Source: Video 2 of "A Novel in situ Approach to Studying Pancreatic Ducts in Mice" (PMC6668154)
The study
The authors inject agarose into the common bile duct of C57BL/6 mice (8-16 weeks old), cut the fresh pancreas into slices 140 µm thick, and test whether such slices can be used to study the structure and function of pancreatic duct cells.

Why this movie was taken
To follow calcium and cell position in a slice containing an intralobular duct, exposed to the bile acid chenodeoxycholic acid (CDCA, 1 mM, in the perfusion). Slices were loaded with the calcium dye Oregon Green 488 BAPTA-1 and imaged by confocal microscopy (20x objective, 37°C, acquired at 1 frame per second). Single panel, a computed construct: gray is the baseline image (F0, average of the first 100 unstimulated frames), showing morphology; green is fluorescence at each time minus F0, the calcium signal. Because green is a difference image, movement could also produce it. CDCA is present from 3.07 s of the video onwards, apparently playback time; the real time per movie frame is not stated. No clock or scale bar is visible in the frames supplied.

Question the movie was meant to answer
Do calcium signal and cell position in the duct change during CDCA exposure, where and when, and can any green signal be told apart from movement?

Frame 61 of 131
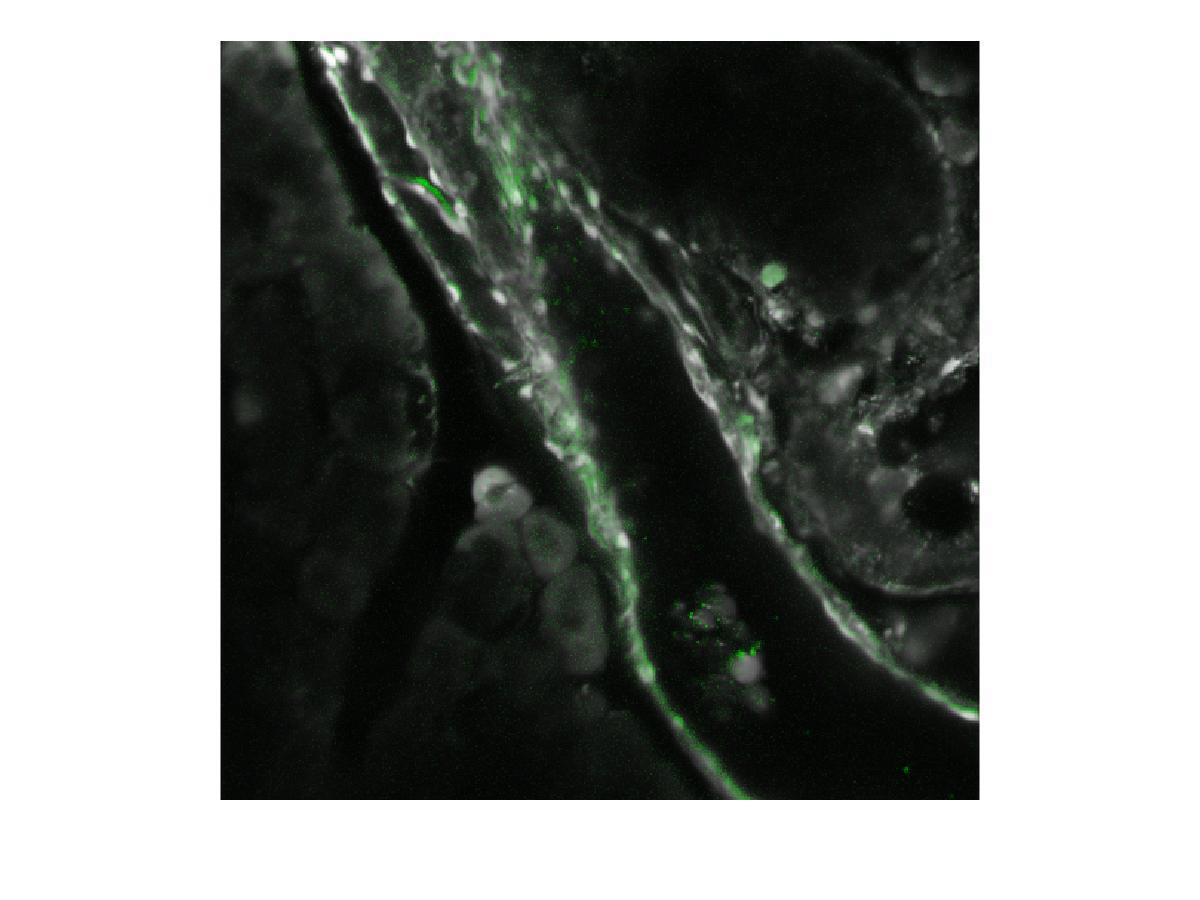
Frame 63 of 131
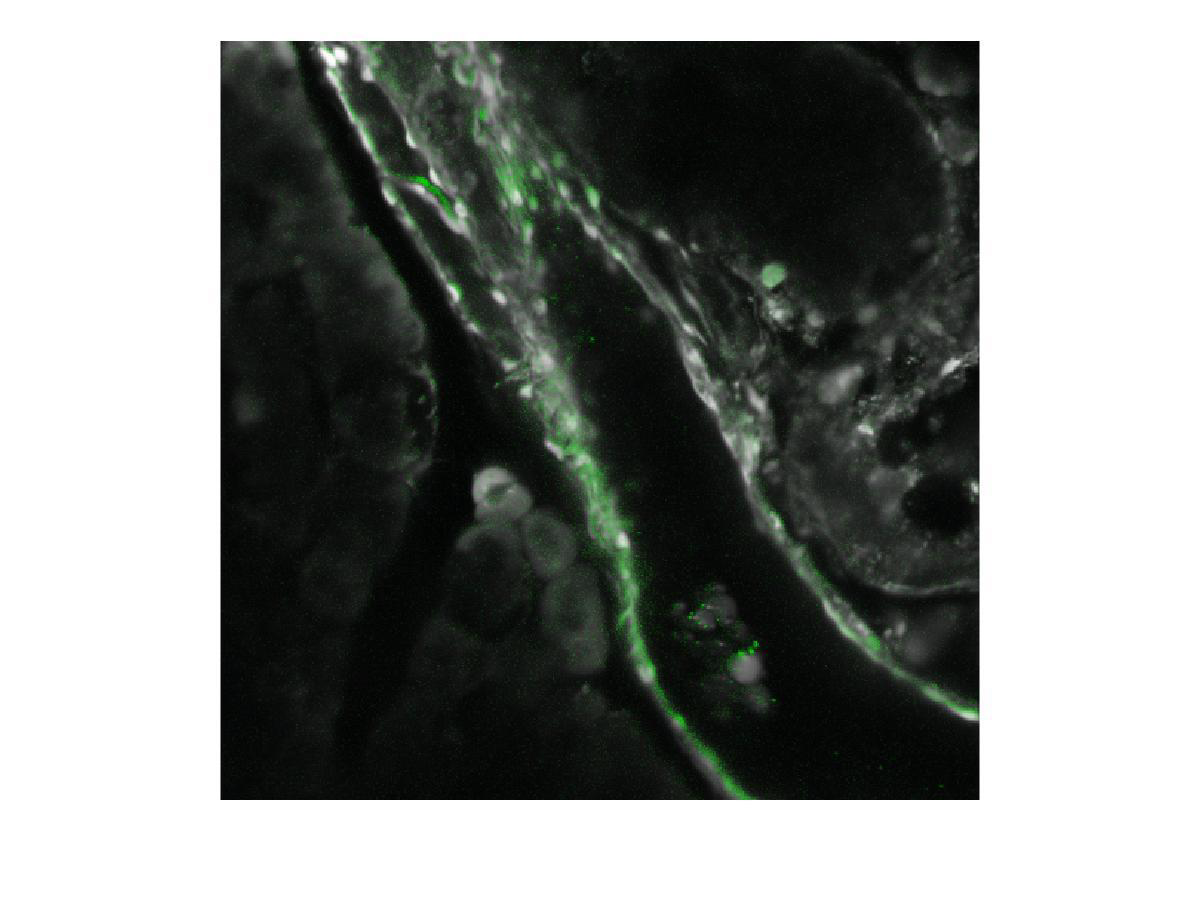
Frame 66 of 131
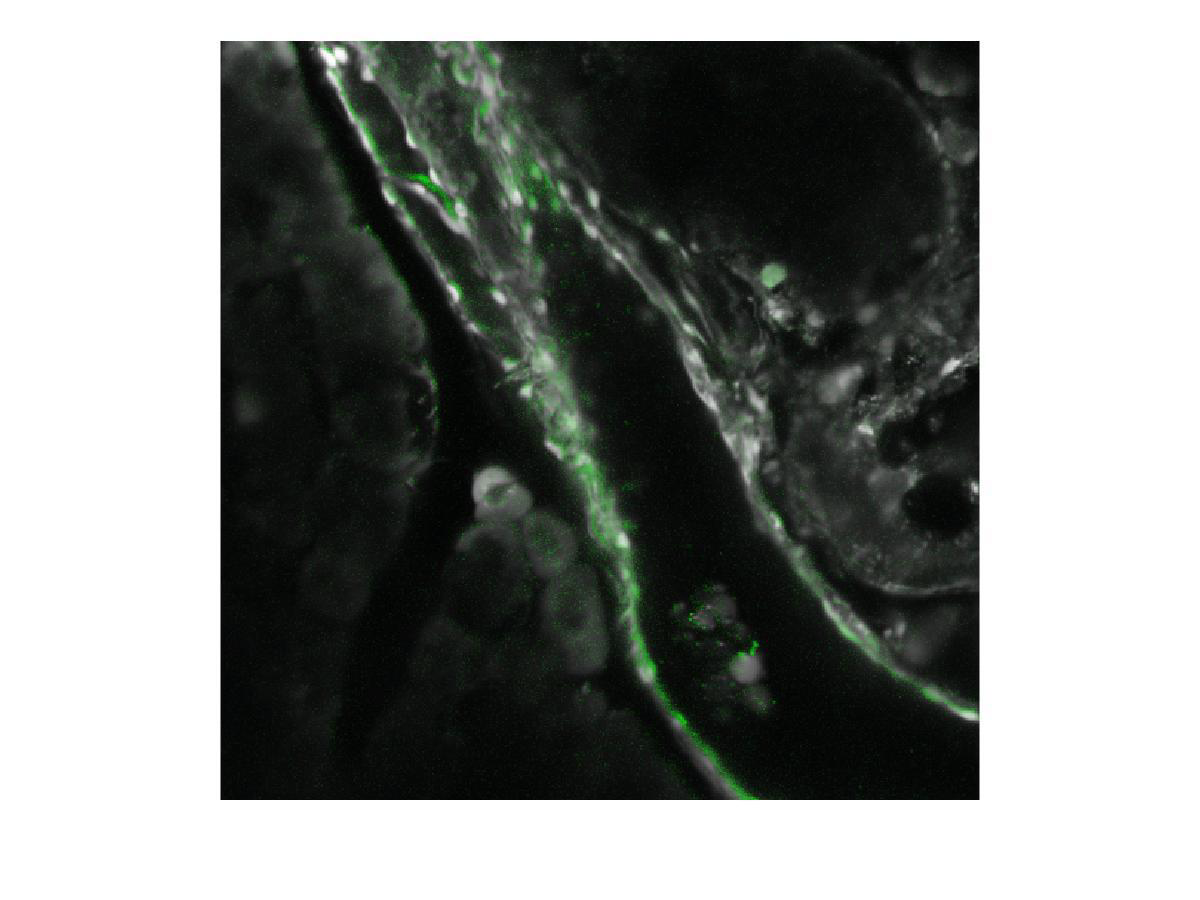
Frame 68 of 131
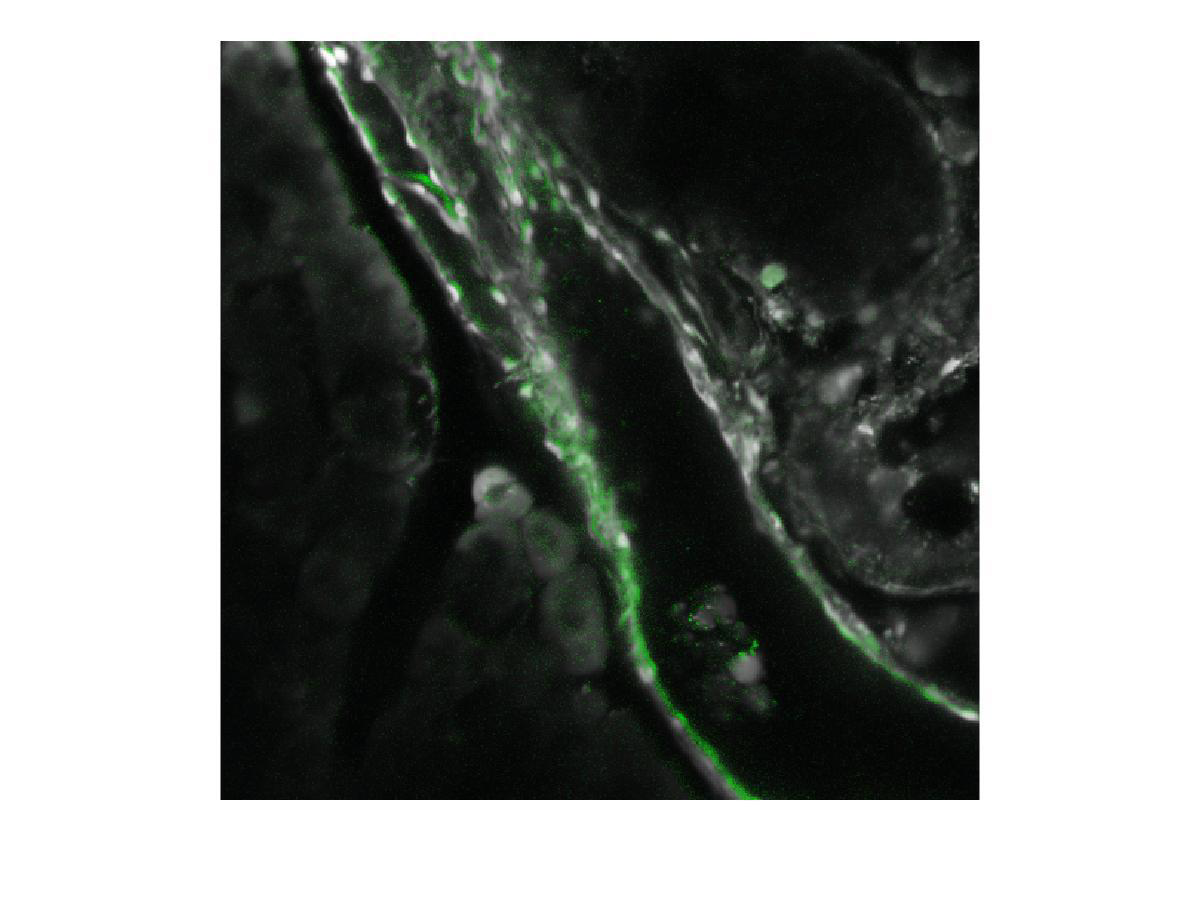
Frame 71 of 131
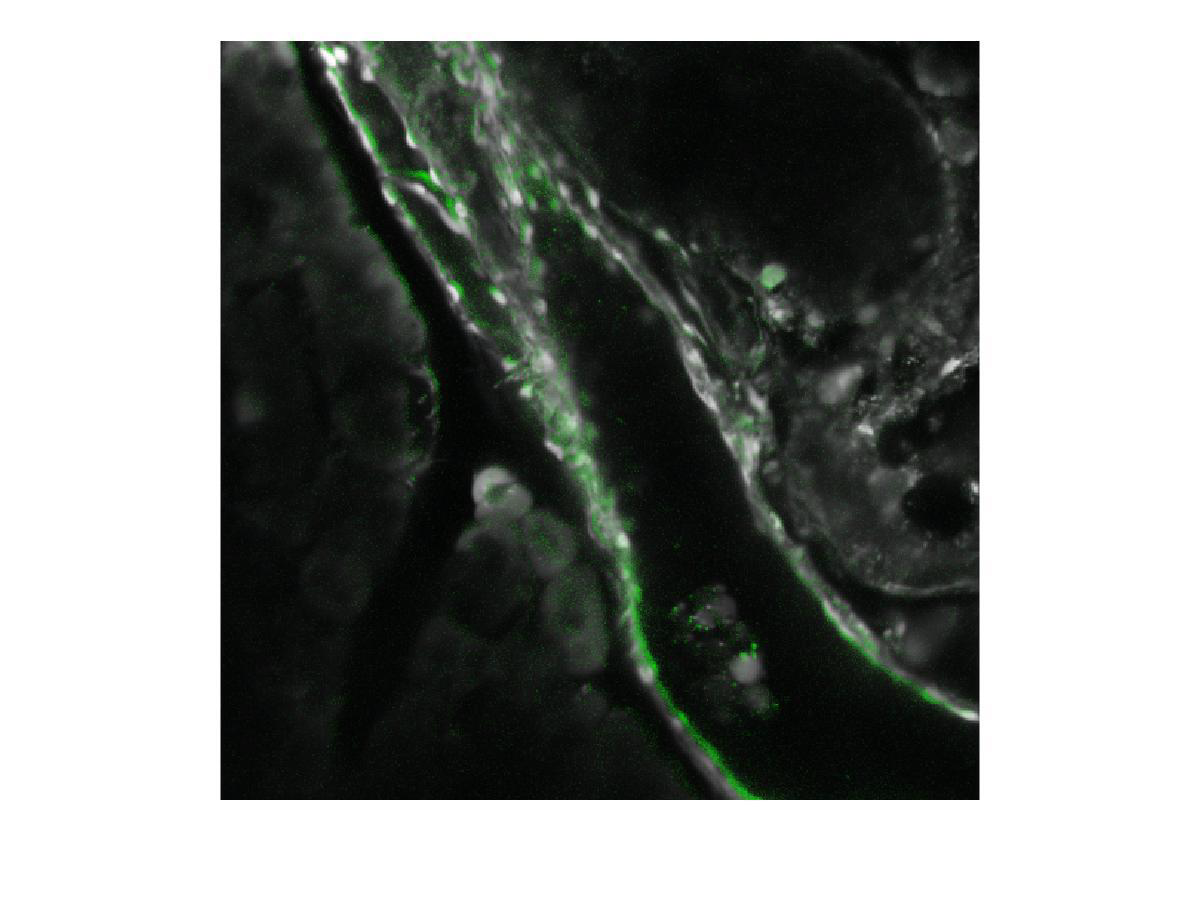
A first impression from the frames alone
Both duct walls move inward and then largely return, narrowing the lumen transiently. Seen: signal builds on the lumen-facing edges of both walls over formerly dark lumen. It is strongest around frames 76-87, draws back from about frames 92-102 and is nearly gone by 128. A rigid sideways slide would put signal on the same side of both walls, so opposing edges imply local narrowing, wall swelling or tilt. Inference: possible causes are epithelial swelling as bile acid enters, pressure from surrounding tissue, contraction of periductal cells, or loss of luminal volume. The background mentions cell position but does not describe reversible narrowing.

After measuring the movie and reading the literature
Bile acid exposure: a pancreatic duct briefly narrows
In one living slice of mouse pancreas, both walls of one duct moved towards each other by about 7% of the channel's width during exposure to a bile acid, then largely moved back, and nearby tissue moved the same way.

No vehicle run, second slice or contraction blocker is available, so cause and mechanism are untested. What can be said is that in this one slice the duct narrows and largely reopens during bile acid exposure.

Brightness rises within both walls at frame 51, before the walls shift. The green then slides to the lumen side. Divided into ten pieces each, the two lower walls are displaced inward in 20 of 20 pieces at the peak and are nearly back in 20 of 20 by the end. Together they close about 13 of 190 px, some 7%, or 7-8 um by an inferred scale. A remainder of about 1-2 px stays.

Is it displacement or thickening? The movie hides losses of light, but its faint positive residue can vanish. On the outer side it drops in 15 of 20 pieces and rises in 5, so displacement dominates, with local thickening or brightening possible. Acini outside the duct also move inward. In total, 22 of 22 usable separate tiles move towards the duct; poorly fitted tissue is not counted.

Is it focus? The other movie is a depth series of the same field. Deeper planes carry both walls the same way, so focus drift cannot bring them together. A tilt could, in principle. Depth change alone, allowed any depth within three planes, explained at most 0.48 of the signal, against 0.57-0.85 for a sideways shift, in 7 of 7 regions. In two regions a neighbouring plane plus shift fitted equally or slightly better, so a small out-of-plane part remains possible.

The first reader offered swelling, outside pressure, contraction and volume loss. Swelling as main cause is unlikely. I prefer contraction around the duct, at 0.5, because brightening comes first and motion centres on the duct. Against it, the left tissue moves almost as a block, which a squeeze of the slice or a perfusion effect would also give, and chenodeoxycholic acid did not contract mouse ileum elsewhere.

The source paper already reports displaced duct cells after calcium and suggests contraction, and Figure 5C shows both facing bands. It states no narrowing, reversal, size or acinar motion. Searches found no other report. What is added is geometry and recovery in one slice, not the discovery of movement.

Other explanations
1. Uniform focus drift: refuted by the depth series, both walls shift the same way. 0.02.
2. Tilt about the duct axis: directions would match, so it is the strongest imaging artefact. The interpolated-depth test came out against it in 7 of 7 regions, and the best depth for the right upper wall and right rim had the sign opposite to that a tilt needs. In its favour: coarse neighbouring planes plus a free shift fit as well or slightly better in two regions (left lower, plane 11, 0.74 v 0.67; islet rim, plane 13, 0.58 v 0.56), so a small out-of-plane part is possible. 0.06 as main cause.
3. Epithelial swelling: would leave the outer border and outside acini in place. Outer residue fell in 15 of 20 segments and acini moved. The 5 segments where it rose allow some local thickening or brightening. 0.05 as main cause.
4. Squeeze of the whole slice, or a perfusion-exchange effect (flow, temperature, solution): fits the left-side block motion; the rise over about 20 frames and slow return argue against a jolt. No vehicle control. 0.25.
5. Loss of luminal volume or pressure: not excluded. 0.08.
6. Luminal-face calcium without movement: brightness-only models explain 0.00-0.39 of moving regions. 0.02. The round cell is an exception, brightness alone explains 0.75.

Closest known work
NEAREST: PMC6668154 (opened, the source). Same: the movement, calcium first, contraction suggested, and both facing bands visible in Figure 5C. Left as new: convergence and narrowing stated and measured, the return, and motion of acini outside the duct.
PMC5088250 (opened, passages): bile acids raise calcium in pancreatic stellate cells; no duct movement in the passages returned.
PMC11226990 (opened, passages): bile acids alter mouse ileal muscle force, but chenodeoxycholic acid did not, at lower doses in another organ. This does not favour direct muscle contraction.
PMC9165796 (opened, passages): acinar calcium in slices; no duct movement in passages returned.
Abstracts only: PMC4759538 (hydrophobic bile acids relax bladder muscle, opposite direction); PMC3963912 (contraction of epididymal duct, time-lapse).
Nine searches of openly licensed papers found no report of reversible pancreatic duct narrowing with bile acid; older non-open work may exist.

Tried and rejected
Direct reading of losses below F0: the construct clips them, so loss of the positive residue was used. Small-tile fits in the luminal cluster and upper branching region: unstable, not used. The luminal cell cluster as a fixed marker: mostly poor fits, 0.2-0.5. Top-right gland edge as a still reference: no usable fit, 0.03-0.15, so it does not show absence of motion. Far-left tissue: not shown to be still, signal too low. Whole-image correlation with unshifted depth differences: 0.25 deeper, 0.11 shallower, no single direction fits. Decay of motion away from the duct: present on the right (about 6, 3, 2.2 px), not shown on the left. Real time per frame: not established.

